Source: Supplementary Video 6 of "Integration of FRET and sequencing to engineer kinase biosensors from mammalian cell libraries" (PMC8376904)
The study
The authors screen large libraries of FRET biosensors in mammalian cells to find more sensitive reporters of the kinases Fyn and ZAP70, then use them to image signalling in T cells and to screen drugs.

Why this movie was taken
It tests the selected ZAP70 biosensor in a live human Jurkat T cell carrying a CD19-directed chimeric antigen receptor (CAR), before and after it meets a CD19-positive tumour cell (Toledo line, according to the matching figure). Three panels, left to right: DIC (transmitted light, with a thin box drawn on it whose meaning is not stated), FRET, and F-actin (red; the probe is not stated). The FRET panel shows the ECFP/FRET emission ratio in colour: hot colours are a high ratio (more ZAP70 activity), cold colours a low ratio. A clock in minutes is printed on the DIC panel, from 0 to 46 min. Scale bar 10 µm.

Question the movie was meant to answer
Does ZAP70 activity in the CAR-T cell change around its encounter with a tumour cell, and if so where in the cell and when?

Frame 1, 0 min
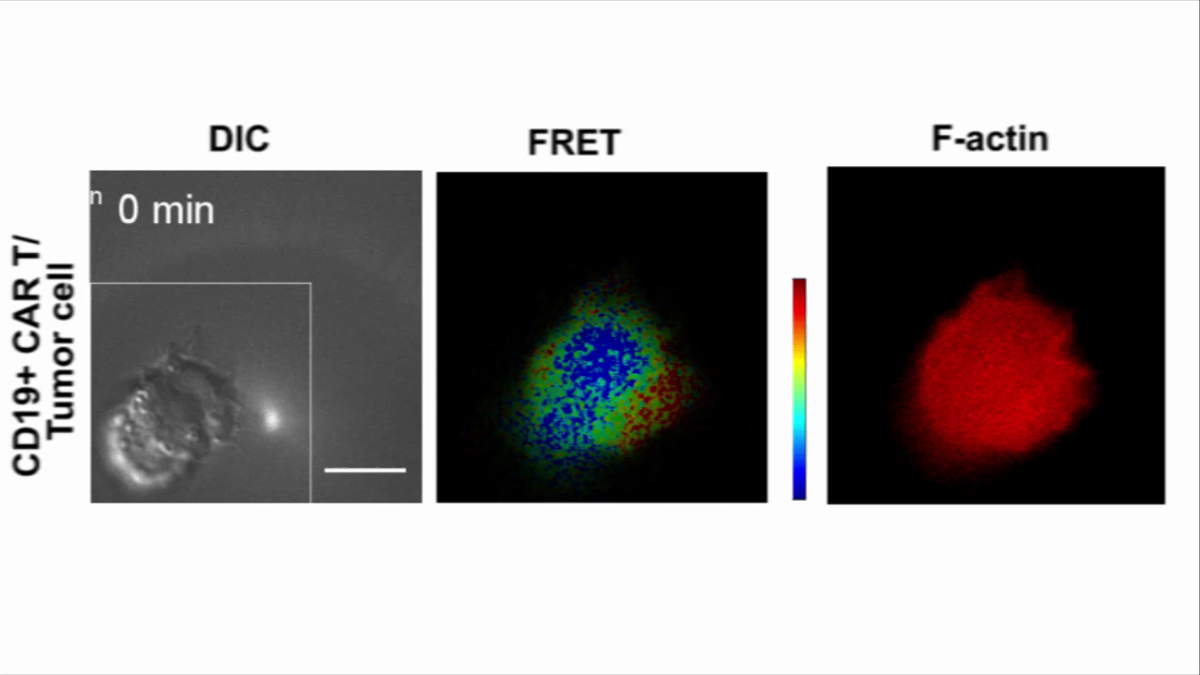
The system is a single CAR-T cell whose engineered receptor lets it recognise CD19 on a B-lineage tumour cell. From other work, CAR binding to CD19 leads Lck to phosphorylate the receptor's CD3ζ tails. ZAP70 docks there, is activated and phosphorylates adaptors such as LAT and SLP-76, which drive calcium entry and rebuild cortical actin into an immune synapse. The biosensor is a substrate for ZAP70; its phosphorylation loosens FRET, so a rising ECFP/FRET ratio reports the balance of kinase over phosphatase activity. The experiment asks whether meeting a tumour cell shifts that balance, and where.

For now the T cell appears to be alone and largely unengaged: no tumour cell is recognisable in DIC, and the small bright object beside it can't be identified. Its ratio is low through the centre and much of the body, as expected when phosphatases hold ZAP70 signalling down. One flank already reads high, which could be local basal signalling at a ruffling edge, though ratios are noisy where the cell is thin and dim. The cell is not passive, since its margin carries small protrusions, but F-actin is spread broadly, only slightly stronger toward one lower side, with no sharp synapse-like band. This uneven ratio is the baseline for judging contact.

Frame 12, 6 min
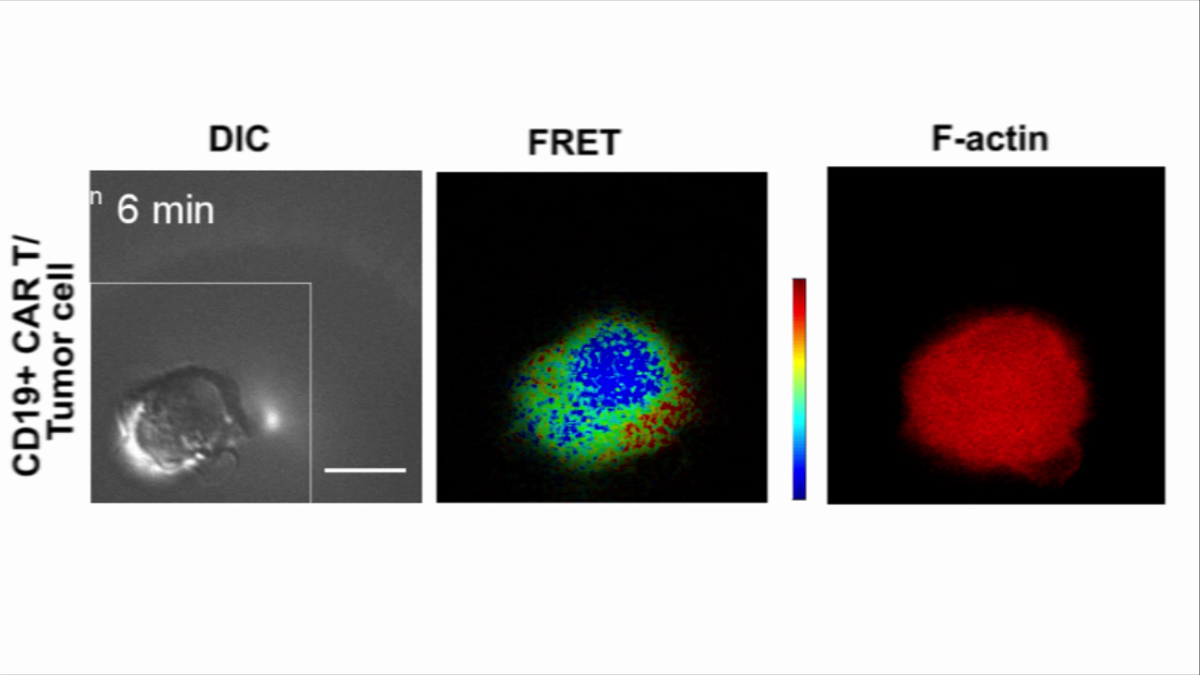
The T cell is reshaping its cortex as if still searching, with no sign yet of CAR-triggered signalling. It pulls in the ruffles and spikes along its upper edge over the first 4 min and rounds up. By 6 min a small, smooth bulge has appeared on its lower flank, edged by faint F-actin. This may be a bleb, where myosin-driven pressure pushes membrane off the cortex before actin refills it, or a curled ruffle. F-actin elsewhere stays broad.

The ZAP70 reporter remains low in the interior. By 6 min the low zone has resolved into a compact round area, probably the nucleus, where sensor would be out of reach of ZAP70 at the membrane. The high flank persists but shifts along the edge as the cell changes shape, so it may reflect basal signalling or noise in thin, ruffling cytoplasm. It faces the stationary bright object, yet no tumour cell is recognisable there. A slight rise on the opposite side is too speckled to call activation.

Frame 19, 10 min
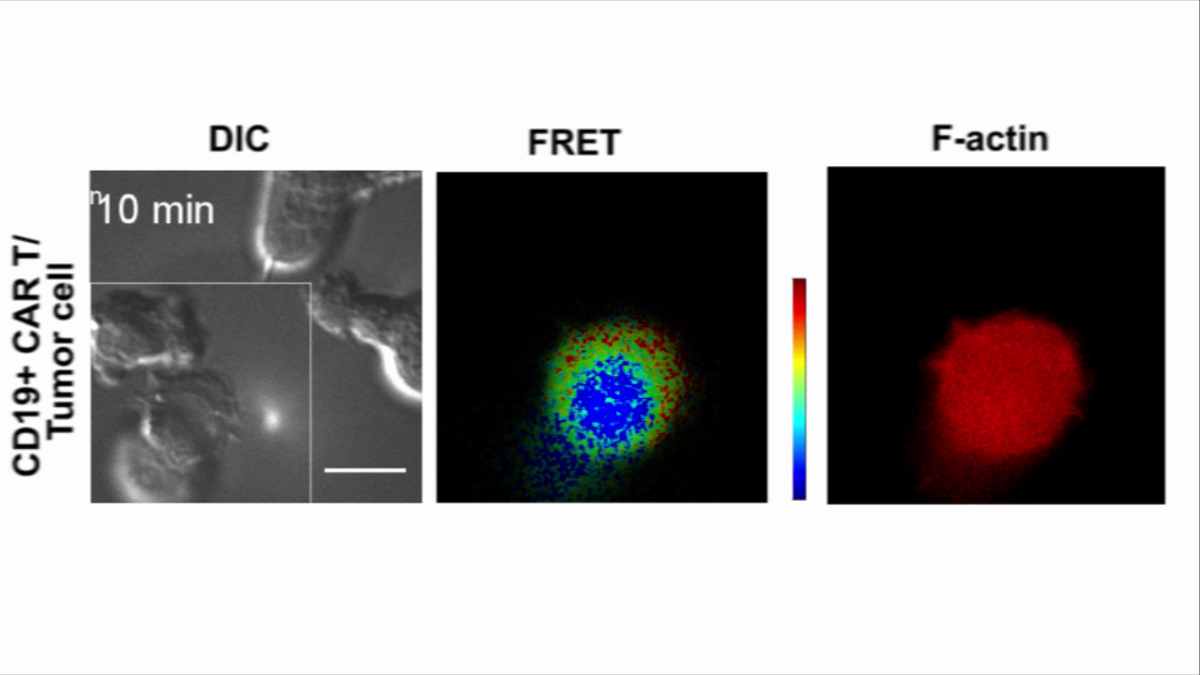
Other cells have now reached the T cell, but it shows no clear CAR signalling yet. By 8 min the cell had contracted into a near-round body. The earlier high flank had dispersed into a patchy rim, so that baseline asymmetry probably reflected cell shape or noise. By 10 min several cells surround it, probably tumour cells just added. One above abuts it and has no visible sensor or F-actin signal, as expected of an unlabelled tumour cell, though DIC cannot prove its identity.

The T cell is sending out short actin spikes, probably probing its surroundings, but no F-actin band marks a synapse. The ZAP70 reporter is somewhat higher along the upper rim, partly toward that neighbour. This could be early signalling, but it is speckled and little stronger than before. The low core stays compact, supporting a nucleus. The dim, low-ratio patch below overlies another cell, possibly a weakly expressing T cell, so it should not be read as lost activity.

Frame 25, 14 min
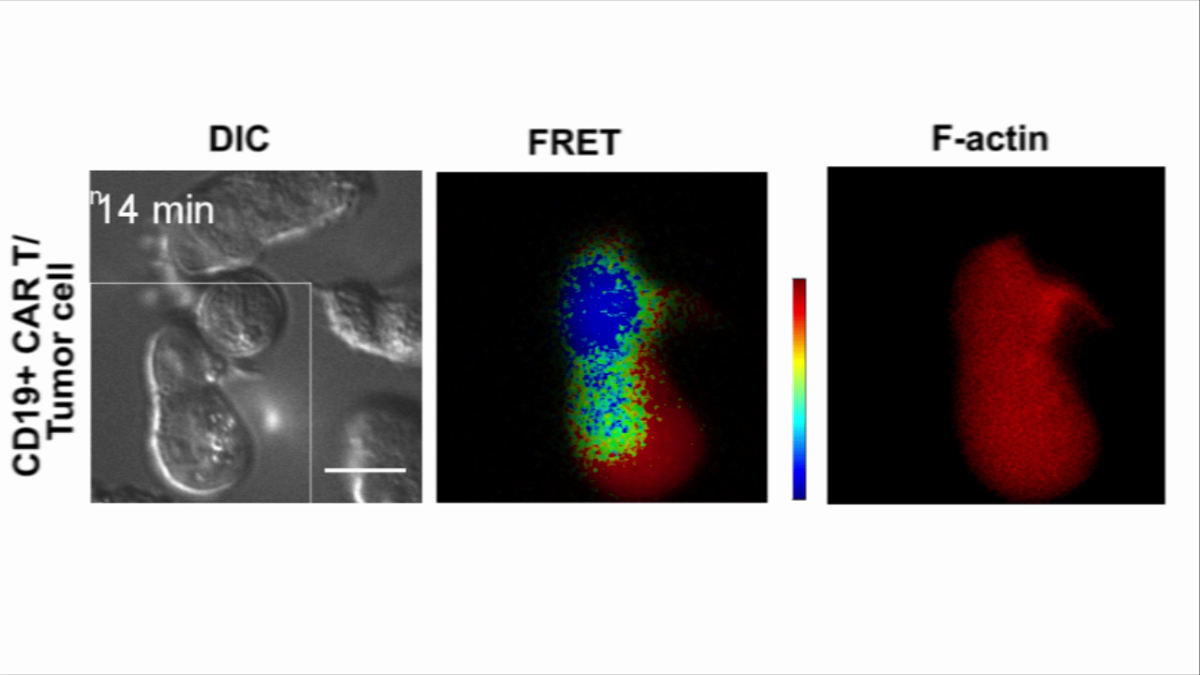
The T cell first rests, then presses onto a neighbour as its kinase reporter jumps. By 12 min it has withdrawn its spikes and become round, and the ZAP70 reporter is low in the core and only modestly higher around the rim. The upper-rim rise at 10 min did not last, so it was probably not early CAR signalling.

By 14 min the cell has spread from about 130 to 175 µm² and taken a two-lobed shape. A round cell without sensor or F-actin signal, a plausible tumour cell, presses on its smooth upper lobe. Just beneath that contact the T cell extends a flap with denser F-actin at its base, probably Arp2/3-driven spreading. Granules fill the lower lobe and the compact low core lies in the upper one, an order that fits a crawling T cell with its nucleus ahead of a granular rear.

The reporter's maximal zone grows from about 3% to 30% of the cell within these 2 min, while the core stays as low as before. The timing fits rapid CAR signalling; in other CAR-Jurkat cells ZAP70 activity rises within 10 min of meeting targets (PMC8893275). Yet the high zone fills the lower lobe's outer side, away from the neighbour, so the rise is not focused at the contact. Phosphorylated sensor may spread through the cytoplasm. Its smoothness comes from a ratio clipped at the top of the scale, and the cell changes shape and focus at the same time, which could add to the jump.

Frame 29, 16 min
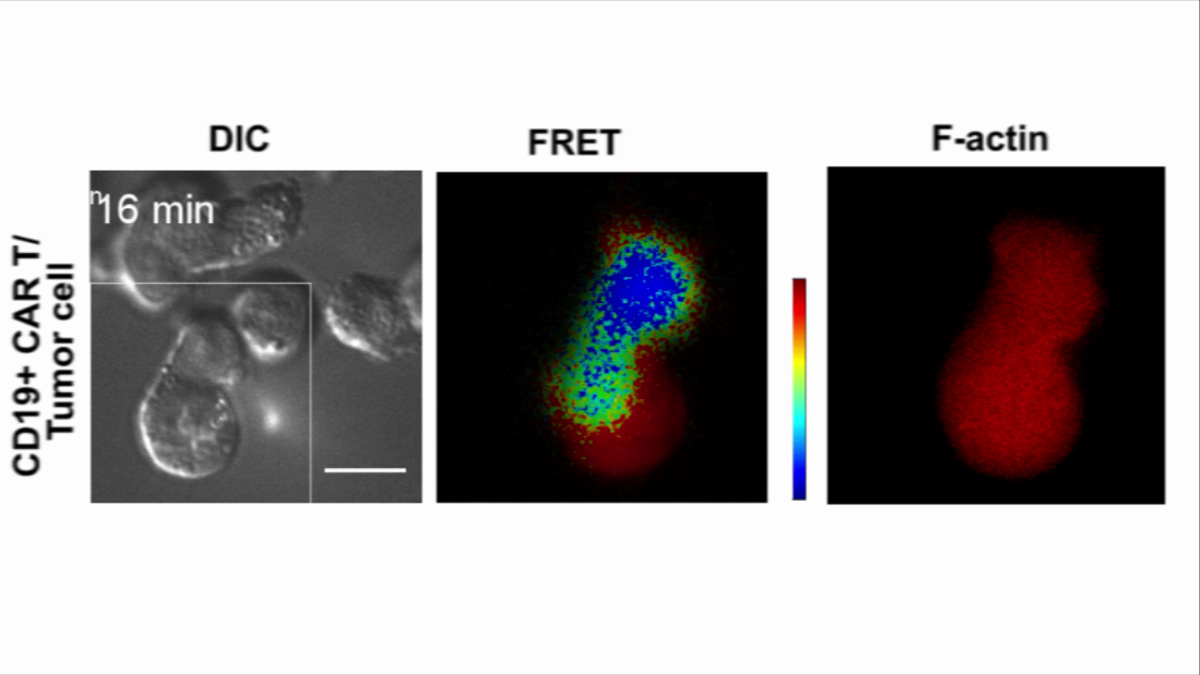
The T cell shifts its front lobe along the round neighbour and stays beside it, but without converting that contact into a clear CAR synapse. Its smooth upper lobe, which carries the compact low-ratio core, leans over and widens next to the neighbour, which still shows no sensor or F-actin signal. The actin-dense flap of 2 min ago is gone, so it was probably a brief exploratory protrusion that lost its branched actin support. F-actin is now even across the lobe, with no band at the contact.

In this lobe the ZAP70 reporter is low in the core and rises only in a thin rim, including sides away from the neighbour, so signalling is not visibly focused there.

The maximal zone still fills the outer side of the granular rear lobe and covers about a third of the cell, so the jump at 14 min is holding. Sensor is about as bright there as in the neighbouring intermediate zone, so the high ratio is not simply sparse signal, although it is clipped at the top of the scale. Kinase activity may be raised through much of the cytoplasm while the nucleus, probably the low core, excludes the response. A high rear and a low front is the reverse of what a signal confined to the contact would give.

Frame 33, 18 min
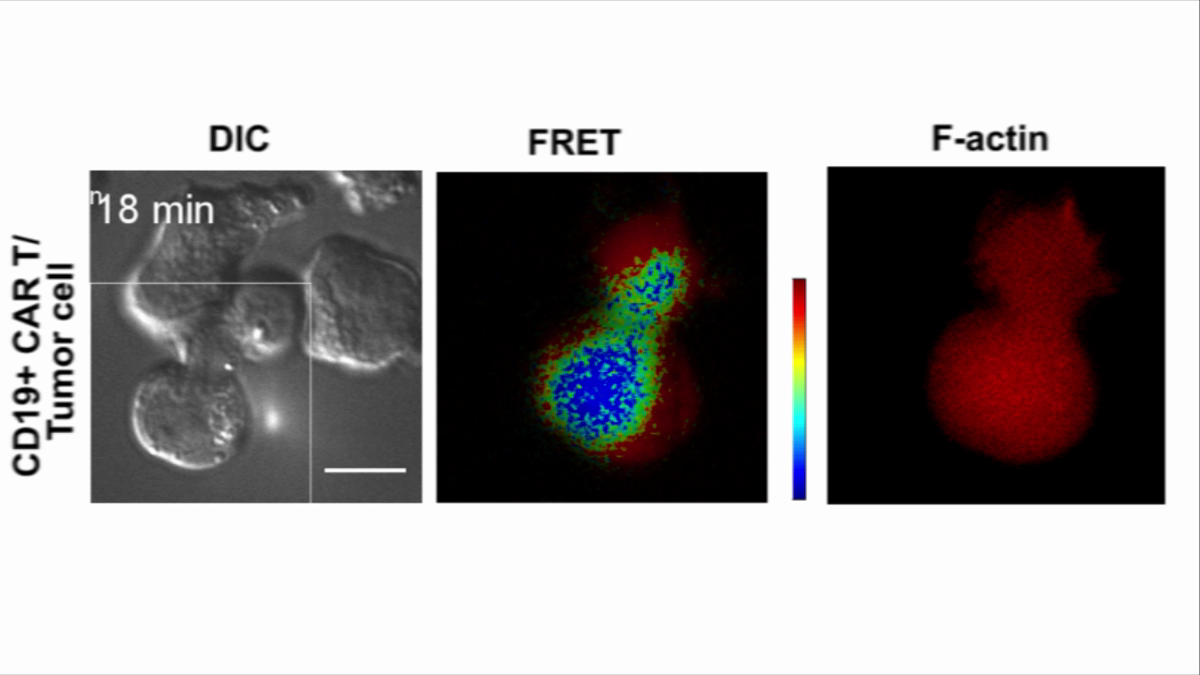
The T cell moves its nucleus and main mass back from the round neighbour while keeping a foothold beside it. Within 2 min the compact low-ratio core leaves the upper lobe and reappears 8 to 9 µm away in the lower one, joined by a narrow neck to a thinner upper strip. The nucleus and surrounding cytoplasm probably squeezed through the neck under myosin-driven contraction. The upper lobe, close to both the round neighbour and the large cell above, grows short actin spikes, probably formin-driven filopodia probing those cells. F-actin is weaker there than in the lower lobe and forms no synapse band.

The core stays low in its new place, as a nucleus would if the sensor inside it is out of ZAP70's reach. As it leaves, the upper tip turns maximal, and the maximal zone in the lower lobe shrinks to one flank. The total is unchanged at about a third of the cell, still far above the level at 12 min. Cytoplasm therefore seems to carry the high ratio wherever the nucleus is not. This supports a lasting rise in kinase activity after contact, but the exchange of places explains the high tip as well as local CAR signalling does.

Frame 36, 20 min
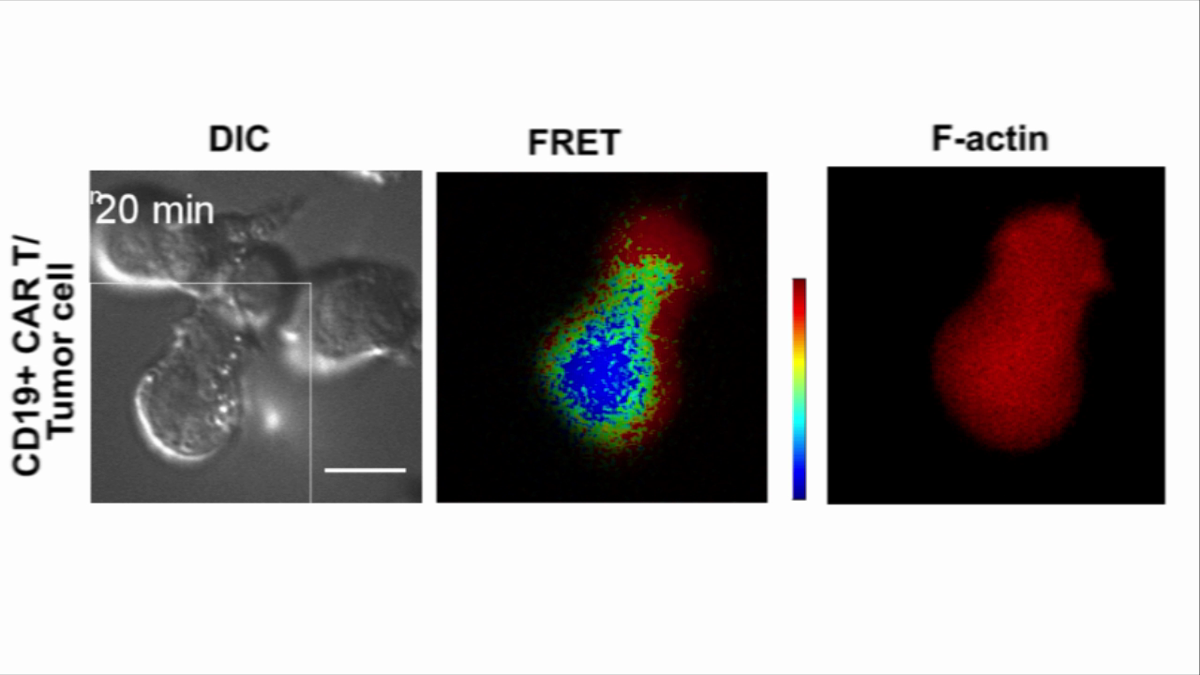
The T cell now fills out its foothold against the neighbours, a plausible strengthening of the engagement. The narrow neck thickens and the two lobes merge into a pear-shaped body, while the short spikes largely disappear, leaving a small point on one side. Actin probably turned from probing filopodia to broader cortical support, but F-actin stays even, with no synapse band.

The ZAP70 reporter stays low in the rear core, turns intermediate through the neck and is maximal across most of the tip facing the neighbours. That gradient would fit kinase activation at CAR contact. However, the maximal zone also runs down one free flank, where granules line the cell edge, and it still covers about a third of the cell. Activity has therefore not grown since 14 min; the high cytoplasm has mainly moved toward the contact as the nucleus settled at the far end. The zone is clipped at the top of the scale, so a further rise within it could not be seen.

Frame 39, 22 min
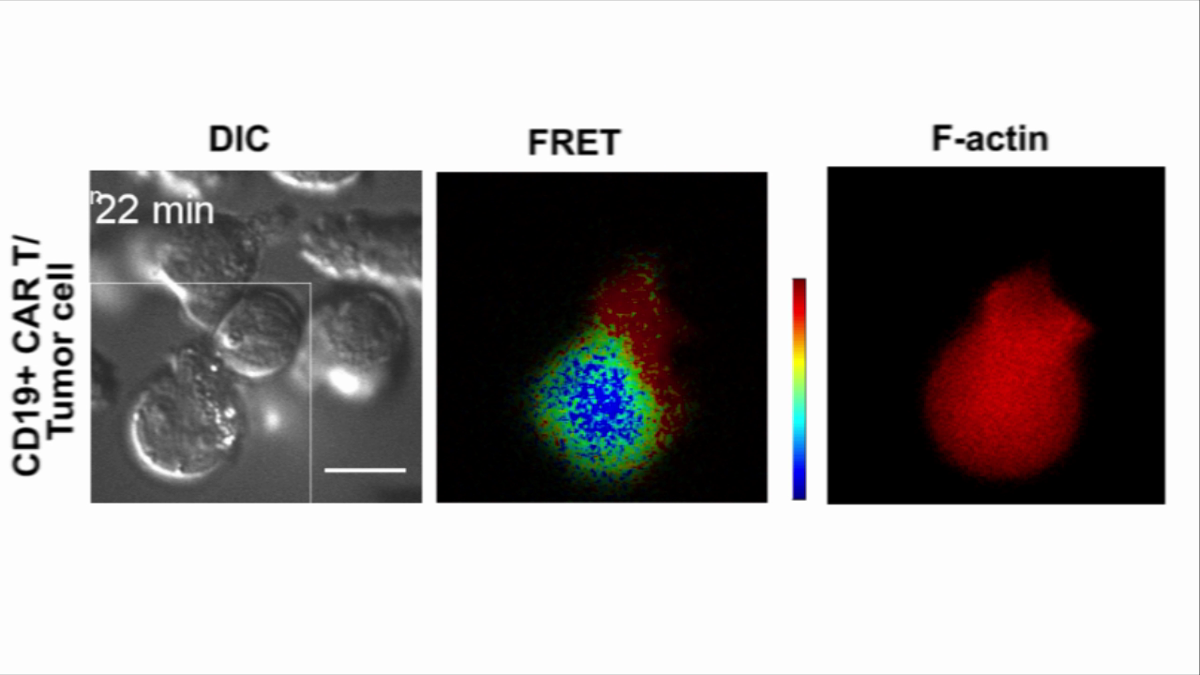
The T cell pulls in its long neck and rounds up while keeping a short extension against a smooth round neighbour, now clearly resolved and probably a tumour cell. Contraction of cortical actomyosin could drive this compaction, drawing cytoplasm back into the body while adhesion holds the extension. F-actin outlines two points flanking the edge that faces the neighbour, so the T cell may be starting to cup it, but there is no sharp synapse band. Granules that sat toward the rear now line the flank beneath the partner and reach into the extension, so the interior begins to turn toward the contact.

The ZAP70 reporter reads maximal through nearly the whole extension, including the neck region that was intermediate 2 min ago. This fits kinase activity at CAR contact, but the maximal zone as a whole shrinks slightly, to a little over a quarter of the cell, and still runs down the adjoining flank. The signal is thus moving with the granule-rich cytoplasm, not clearly rising. The low core breaks into low and intermediate speckle, which could be a small rise or mixing as the cell rounds.

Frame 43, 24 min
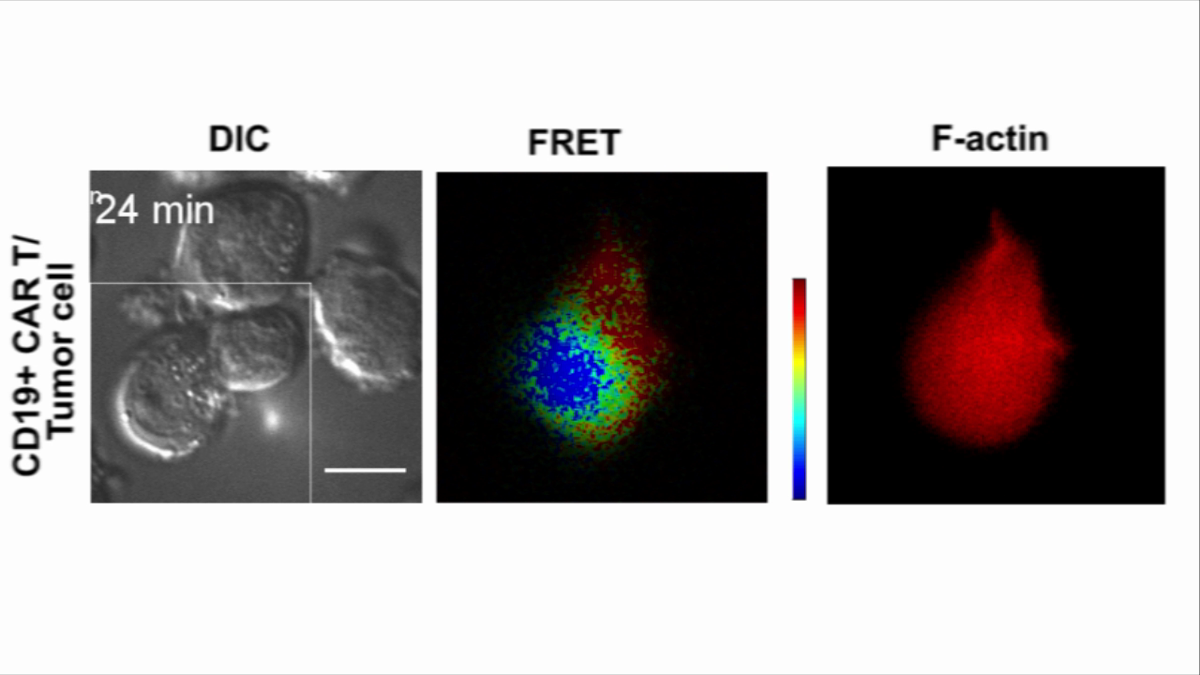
The T cell widens its contact with the round neighbour and appears to start wrapping it, the clearest sign of engagement so far. In DIC their edges now press together over a broad junction. The F-actin outline takes a teardrop shape, with a thin point growing along one side of the neighbour and a small hook persisting at the other. The edge between them is slightly concave and matches the neighbour's position. Adhesion plus local actin polymerisation could drive this cupping. F-actin is slightly denser near the points but forms no synapse band, so a mature synapse is not evident.

The ZAP70 reporter is highest in the extension and along the contact-facing side, while the low core is compact again on the far side, probably with the nucleus. This polarity fits CAR signalling at the contact. The core's speckle at 22 min was therefore not a sustained rise. The high zone is now more mixed with intermediate values, so activity is not clearly increasing, and thin cytoplasm could still inflate the ratio.

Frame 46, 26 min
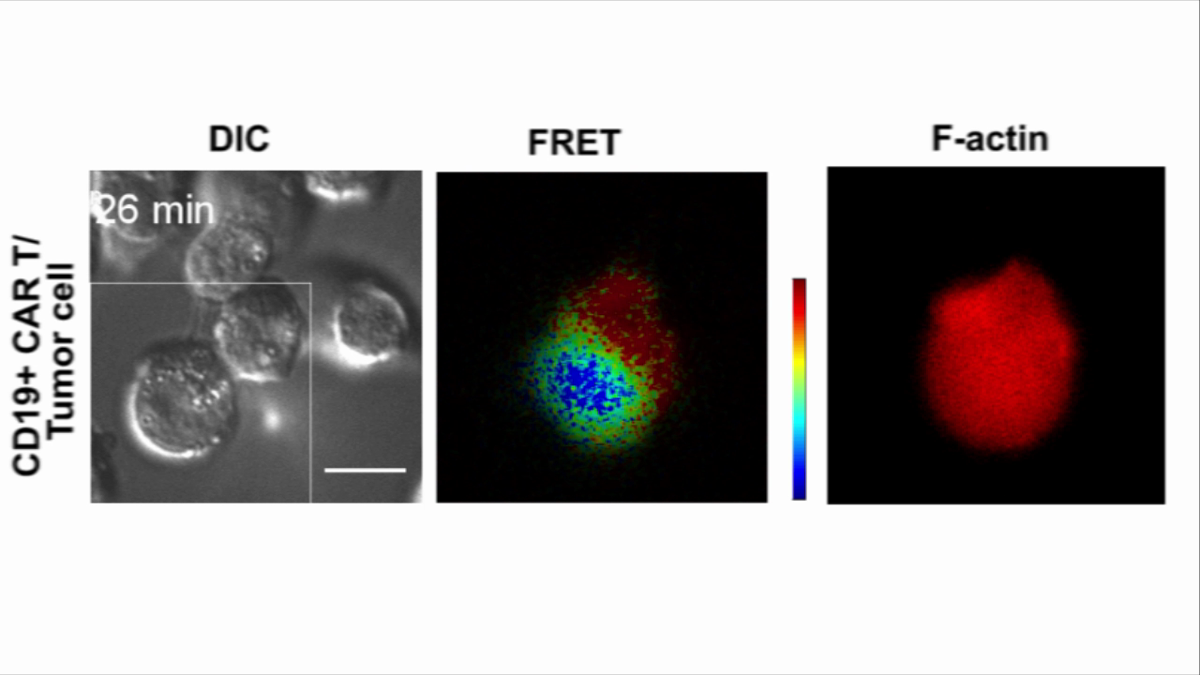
The T cell draws in its extension and rounds up while staying attached to the probable tumour cell, so it seems to keep adhesion but lose the cup it was forming. The other cells nearby shift position, yet this pair stays together. The long F-actin point shrinks to a blunt tip, the hook is nearly gone and the concave edge between them fills out, while the junction in DIC looks narrower. Actomyosin contraction probably outpaced actin growth at the cup's margins, so the wrapping I described at 24 min was transient. F-actin is slightly denser in a shoulder on the side away from the contact, with only a faint spot near the former hook. That is not a synapse band.

The ZAP70 reporter stays highest on the neighbour-facing side even though the thin point has retracted. This modestly favours contact-linked kinase activity over a thin-edge artefact, though clipping is still possible. The low core mixes with intermediate values, as it did briefly at 22 min, so a spreading signal is not established.

